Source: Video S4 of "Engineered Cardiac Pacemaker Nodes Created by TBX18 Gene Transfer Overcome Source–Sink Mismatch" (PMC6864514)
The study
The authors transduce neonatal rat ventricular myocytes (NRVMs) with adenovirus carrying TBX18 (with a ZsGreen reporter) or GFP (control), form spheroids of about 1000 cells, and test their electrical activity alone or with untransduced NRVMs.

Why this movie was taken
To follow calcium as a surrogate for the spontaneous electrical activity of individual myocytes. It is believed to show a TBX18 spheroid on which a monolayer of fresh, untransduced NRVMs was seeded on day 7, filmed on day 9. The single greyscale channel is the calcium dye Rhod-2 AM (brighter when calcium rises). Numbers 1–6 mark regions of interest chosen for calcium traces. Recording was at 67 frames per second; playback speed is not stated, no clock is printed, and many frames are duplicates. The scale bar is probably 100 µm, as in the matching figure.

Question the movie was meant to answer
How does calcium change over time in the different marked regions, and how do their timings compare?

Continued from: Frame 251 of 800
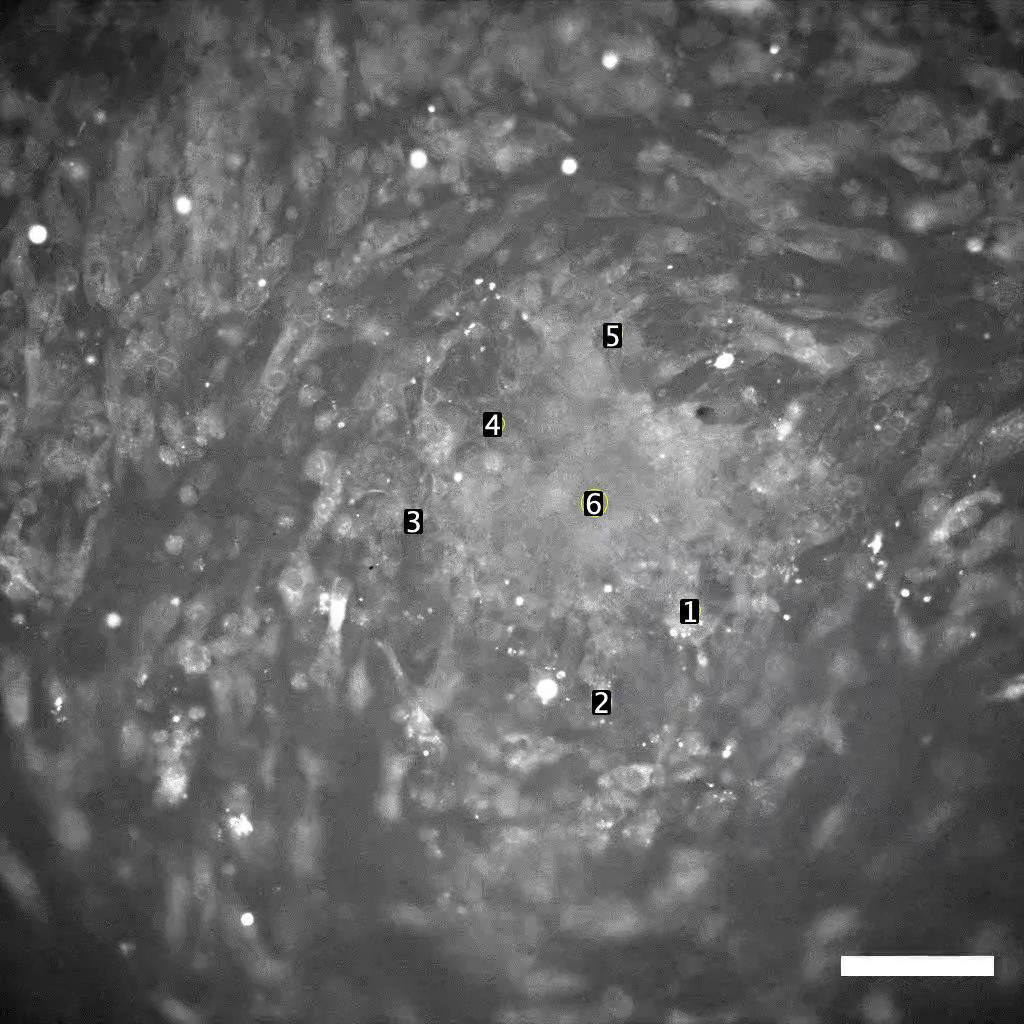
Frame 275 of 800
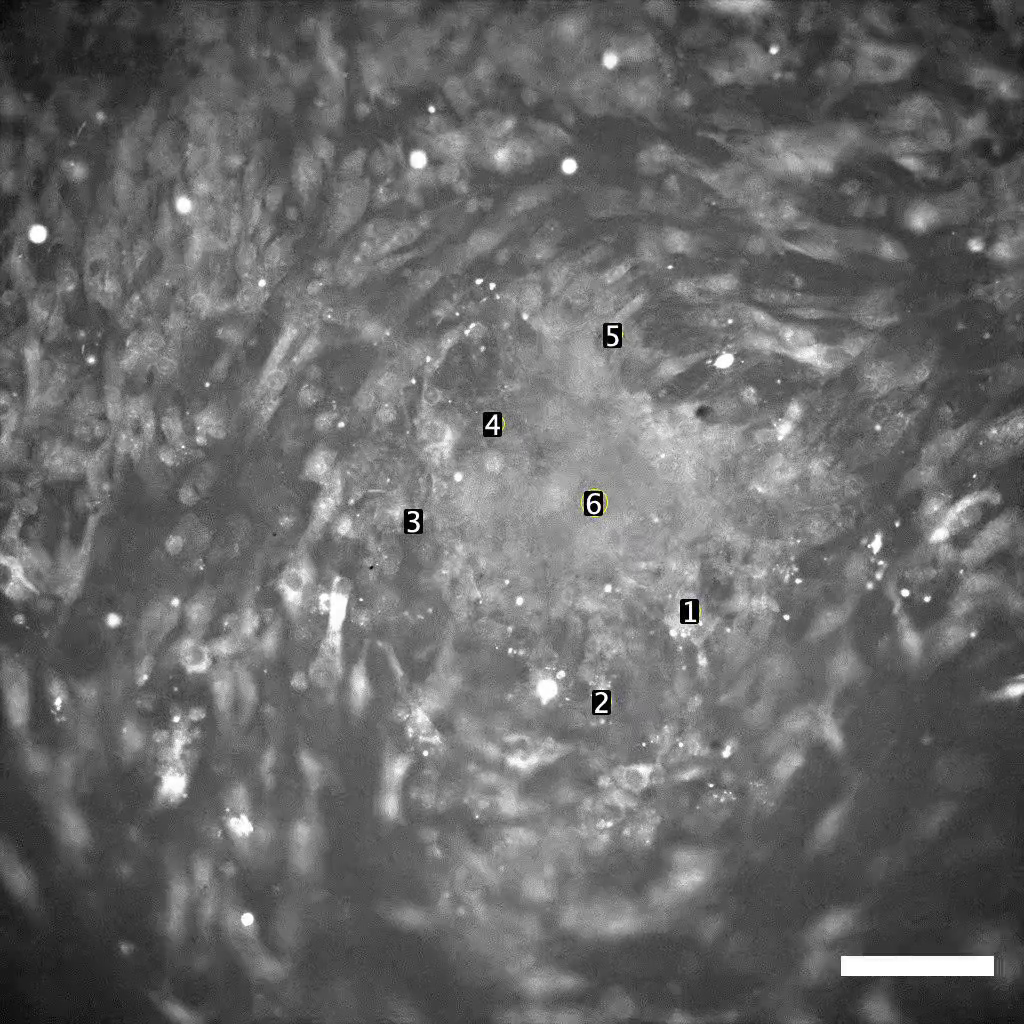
The coupled myocytes fire their third beat, and it comes early. The rise begun at frame 251 reaches about 80–90% of its peak on every side of the spheroid by frame 253, in all six regions, then falls gradually and is still above rest at frame 275. This upstroke follows the second by about 104 file frames, against about 135 before. The images advance steadily, with no repeats among those compared, so the rhythm itself is irregular.

Calcium clearance had finished well before this beat, so the timing probably reflects when the trigger fired: its cells drifted to threshold faster, or a different site took over. Both are plausible with TBX18 cells and spontaneously active neonatal myocytes present.

The transient is again slightly smaller, about 83% of the first beat's rise. The core around region 6 takes part and recovers early, losing half of its rise about 12 file frames after the upstroke, against 16–19 in the outer sheet. By frame 253 the wave has already crossed the field, so the regions' order cannot be ranked; only the earlier start at the sheet's edge, on the side of regions 3 and 4, hints at the direction.

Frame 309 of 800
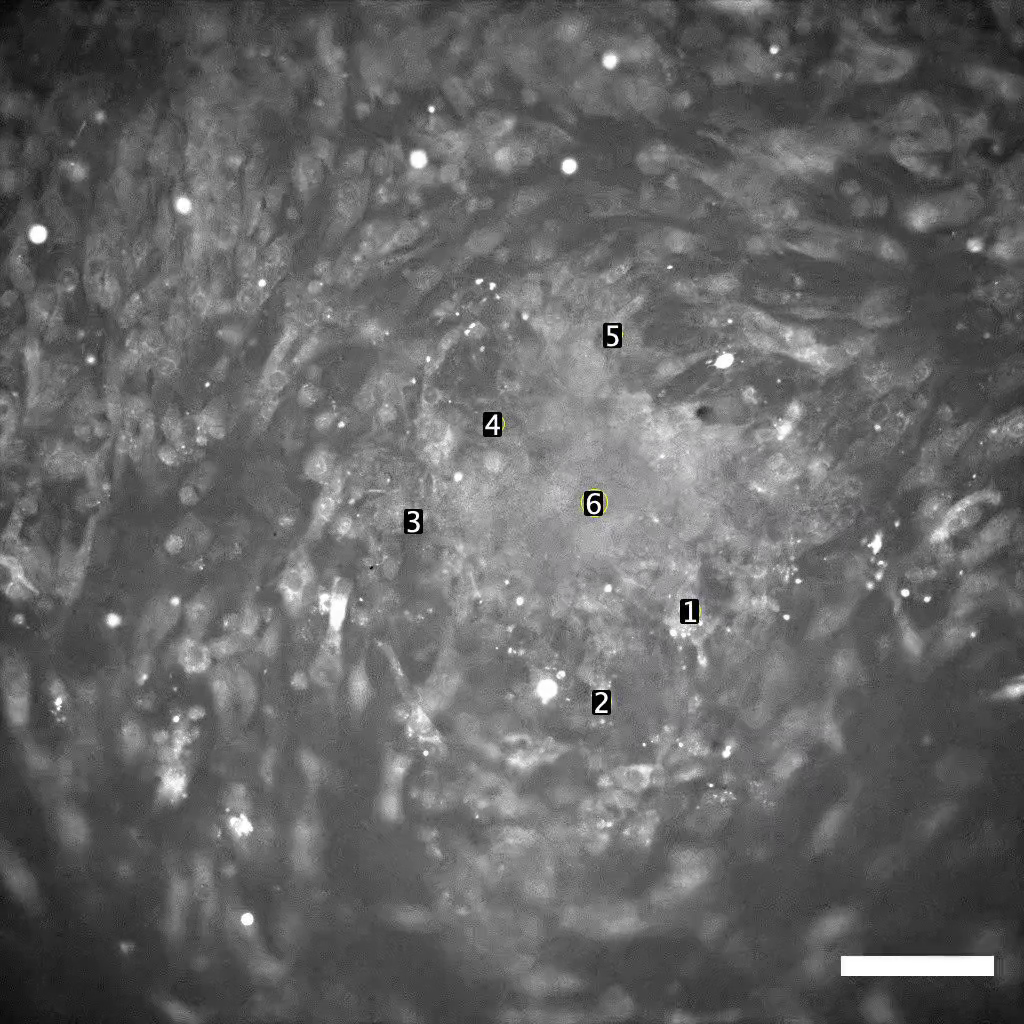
The myocytes clear the third beat's calcium and return to diastole. Rhod-2 falls in the cells between regions 2 and 3 and across the rest of the sheet until about frame 292, then changes little through frame 309. Recovery again takes roughly 40 file frames, so the shorter wait before this beat did not visibly slow clearance. SERCA and sodium–calcium exchange probably had spare time even at the shorter interval, which fits the earlier view that the trigger, not calcium removal, sets the rhythm.

The cell below region 3 loses its bright cytoplasmic ring, while perinuclear rims become clearer in the upper-left sheet, repeating the earlier pattern.

No second, smaller rise follows the transient in any marked region. The sheet therefore shows no sign of the spontaneous after-release that an overloaded sarcoplasmic reticulum can produce, though a weak local event could be missed. The core around region 6 keeps its steady glow, and the recovery reveals no leader.

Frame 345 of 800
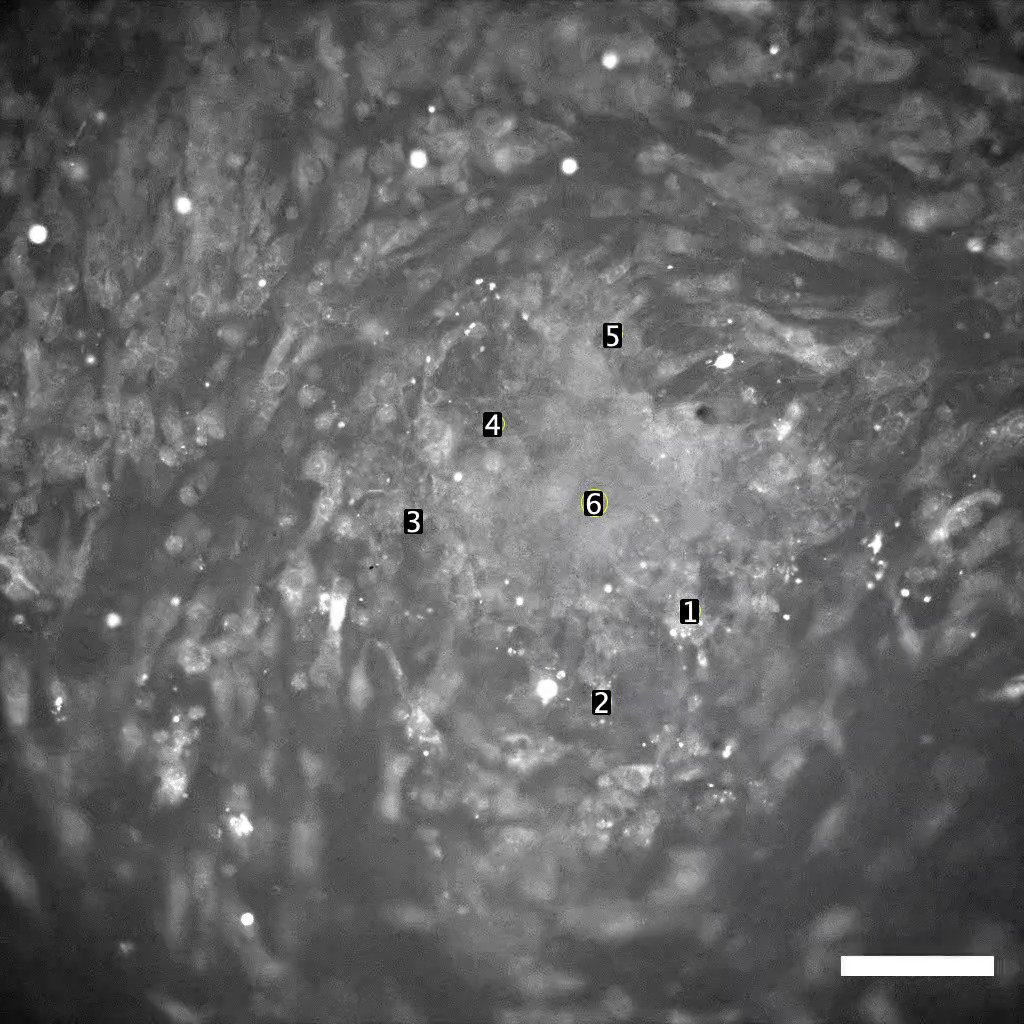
The myocytes stay in diastole, with no fourth beat through frame 345. Rhod-2 drifts down slightly in the sheet beyond regions 3 and 4, where perinuclear rims stand out a little more clearly, and otherwise holds steady. This faint late decline fits the last cytosolic and nuclear calcium being removed slowly, as SERCA and sodium–calcium exchange work against an already low concentration. It also suggests that recovery has a small tail beyond the roughly 40 file frames estimated earlier, though a slight loss of dye signal could look similar.

The tissue is now about 90 file frames past its third upstroke, still short of both earlier gaps (about 135 and 104). The silence therefore cannot yet show whether the rhythm is speeding up or simply varying from beat to beat, but it does argue against a sustained switch to a much faster trigger. No marked region, including the spheroid core at region 6, rises alone before the others, so a local leader remains unidentified.

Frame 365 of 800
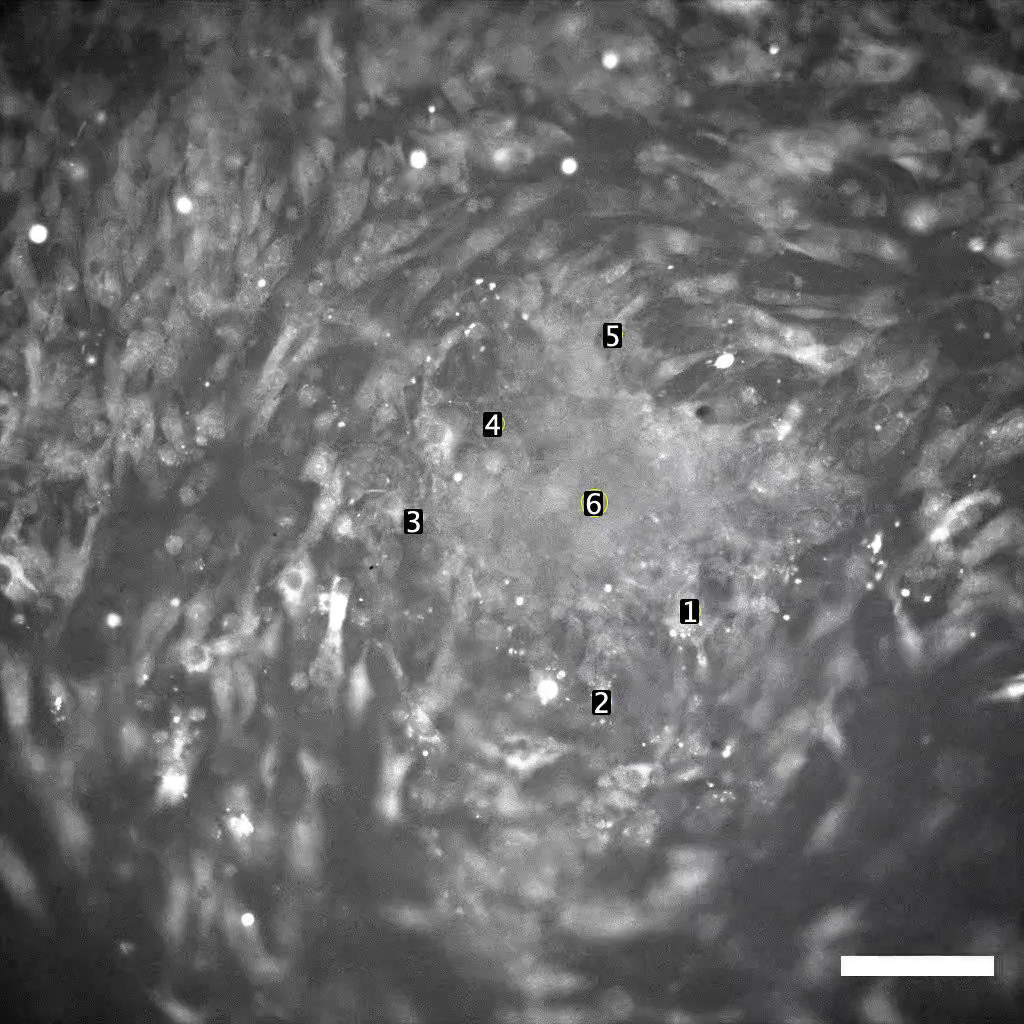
The coupled sheet fires its fourth beat, right after frame 345, and the spread again shows an order. At frame 347 Rhod-2 has reached about 80–85% of its peak in the sheet beyond regions 3 and 4 and at regions 4 and 5, 72–74% at regions 2 and 3, 53% at region 1, and 43% both at the core (region 6) and in the sheet beyond region 1. All are near peak by frame 349–351, and the rise is still fading at frame 365. This nearly repeats the second beat, so excitation probably came once more from the side of regions 3 and 4, with the spheroid core following rather than leading.

The lag is about one file frame. Other neonatal rat myocyte sheets conduct at roughly 21–27 cm/s [PMC3564921], which would cross this field in a few milliseconds, so a delay this short is plausible for conduction.

The gaps between upstrokes are now roughly 135, 104 and 94 file frames, so the trigger is probably speeding up, perhaps through steeper diastolic depolarisation, though ordinary beat-to-beat variation could give this series. The peak rise has dropped to about 78% of the first beat's. Shorter rest may leave less time to refill the sarcoplasmic reticulum, but dye loss to the light could also contribute.

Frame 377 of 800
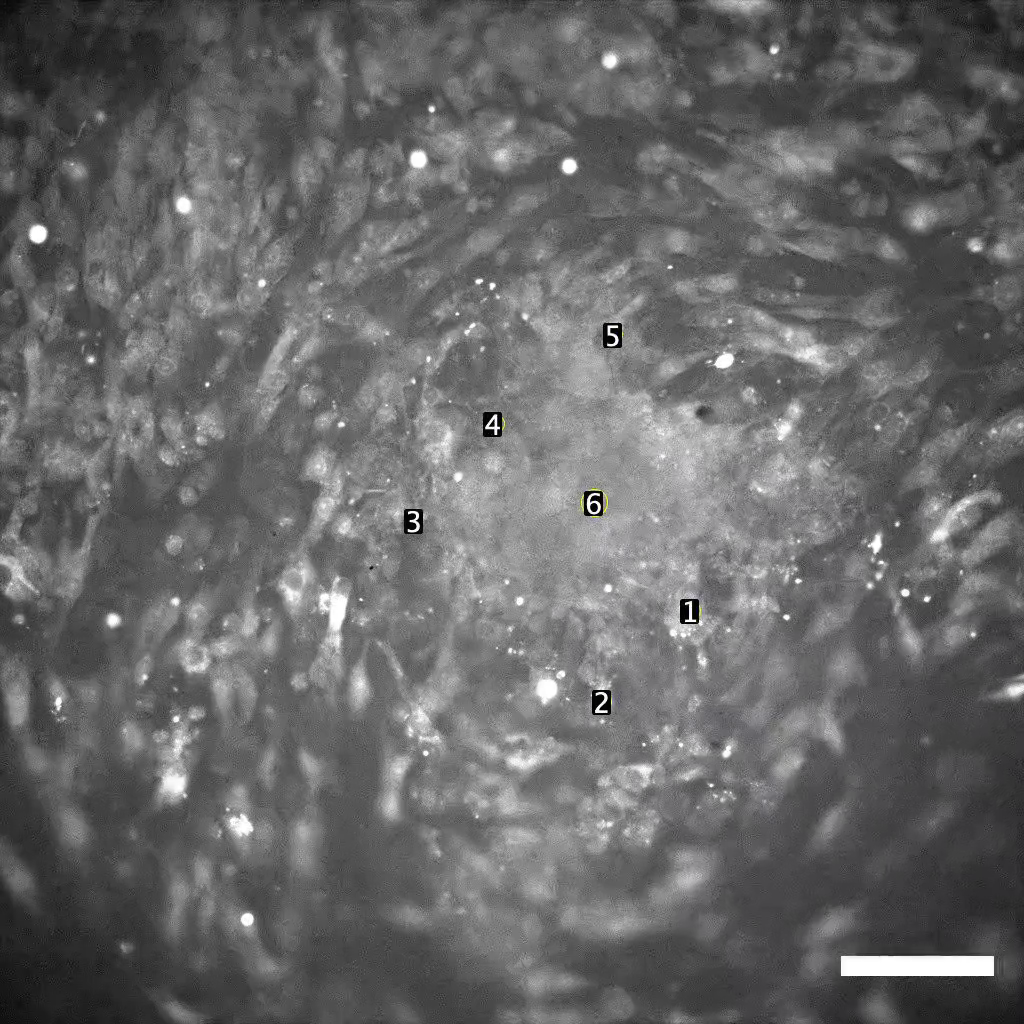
The myocytes are still clearing calcium from the fourth beat. Rhod-2 falls gradually with no second rise, and by frame 377, about 30 file frames after the upstroke, the sheet has lost roughly 80% of its rise. Half-recovery of the whole field took about 18 file frames, against 16 after the first beat, so clearance has slowed only slightly despite the shorter wait of about 94 file frames.

The spheroid again recovers first: regions 1, 2, 4 and 6 lose half of their rise about 14–15 file frames after the upstroke, while regions 3 and 5 and the outer sheet take 17–21. This order has held after every beat so far. It is not the order of firing, since the core was among the last to rise. A briefer transient in the spheroid is therefore the better explanation.

Several nuclei farther out in the sheet stand out as pale discs. This repeats the lag seen after the first beat and fits cytosolic calcium being pumped away before nuclear calcium can diffuse out.

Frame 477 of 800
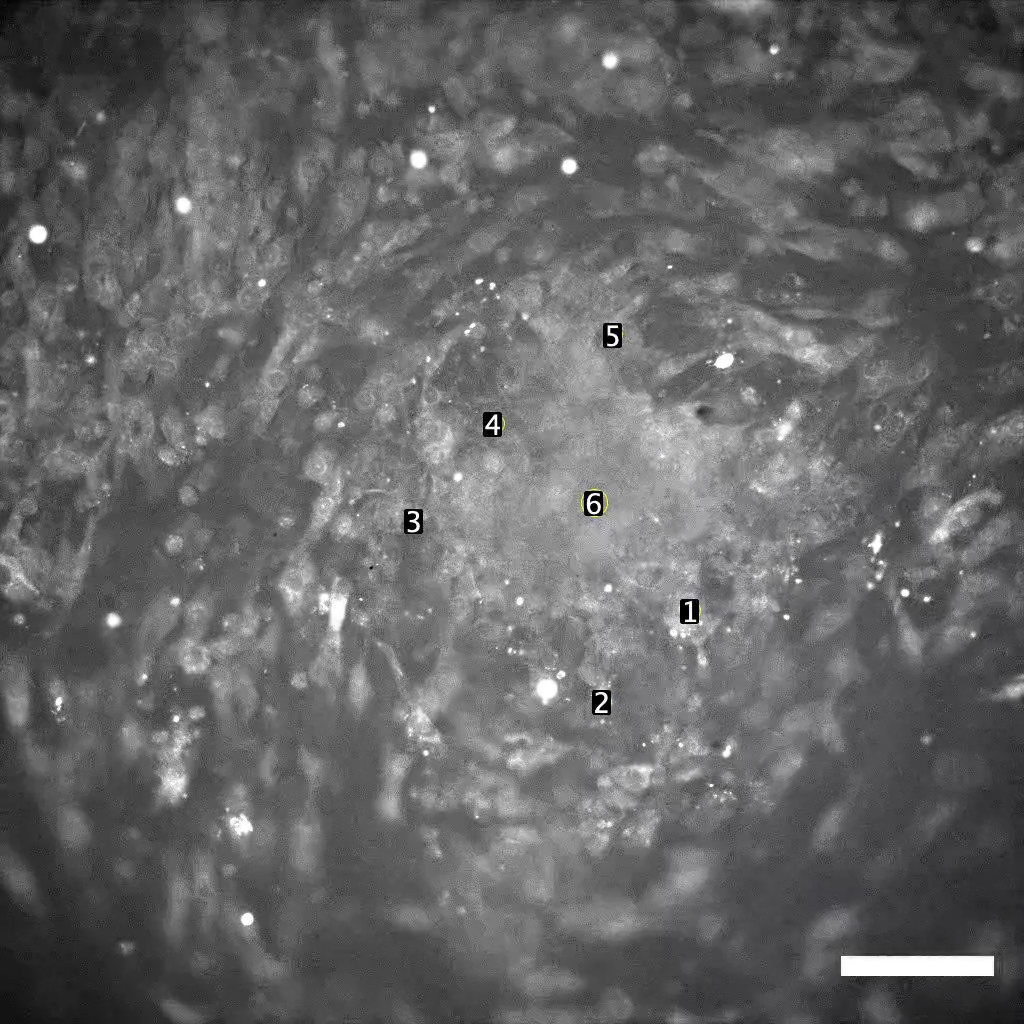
The myocytes finish clearing the fourth beat's calcium and then stay in diastole, with no fifth beat through frame 477. Rhod-2 falls around the spheroid until roughly frame 394–410, then holds near rest; the pale nuclei in the outer sheet fade and perinuclear rims reappear, as after earlier beats. Another sheet-wide transient of about 40 file frames would have been caught.

The tissue is now about 130 file frames past its fourth upstroke, longer than the previous two gaps (104 and 94), so a steadily quickening trigger no longer fits. The rhythm more likely varies from beat to beat. Possible causes are fluctuating diastolic depolarisation in one trigger site, competition between sites, or a trigger impulse that failed to excite the electrically heavy sheet. A failed impulse would probably leave a local calcium rise at its source, and none is visible in regions 1–6, but a weak one in the hazy core could be hidden.

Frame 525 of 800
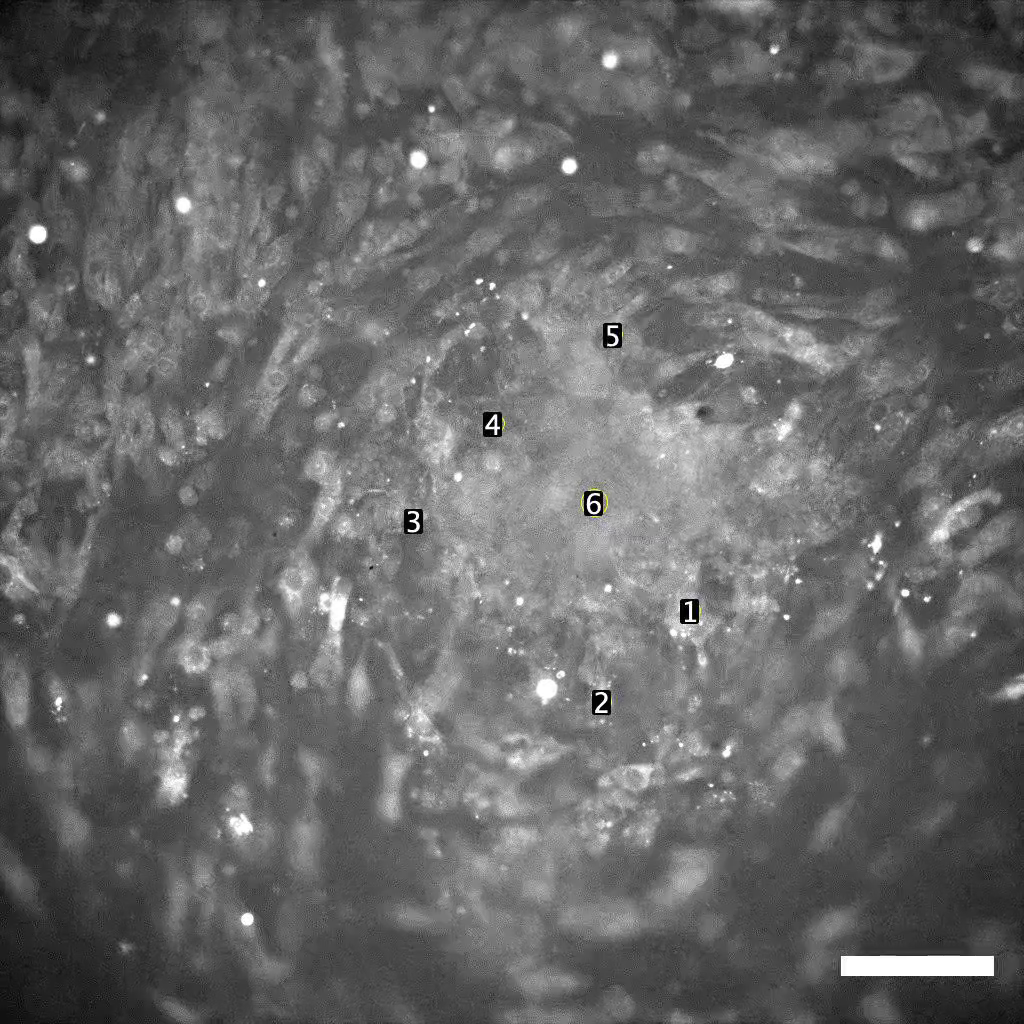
The myocytes near region 1 begin a slow calcium rise at the end of the longest pause so far. Rhod-2 shows no transient until about frame 503. From roughly frame 505 it climbs gradually at region 1 and in the sheet on that side and below the spheroid, reaching about 28% of the coming peak at region 1 by frame 523 and 39% at frame 525. The core (region 6) and regions 3 and 4 lag, at about 16–19% at frame 525, and the sheet beyond regions 3 and 4 has reached only 10%. Crisper contrast at frame 501 is video encoding, but the climb is in cells, grows steadily and is uneven in space.

No such ramp preceded the earlier beats. A slow rise before firing is what pacemaking cells can show: in sinoatrial cells, local calcium releases late in diastole drive inward sodium–calcium exchange current toward threshold [PMC6121616]. The cells near region 1, at the spheroid's margin, may be doing this, and coupled neighbours may be drawn along. Gradual depolarisation opening calcium channels would look the same.

The wait since the fourth upstroke is now about 180 file frames, against 94–135 before. With the rise starting on the opposite side from the earlier wavefronts, a change of trigger site now explains the long pause better than a blocked impulse.

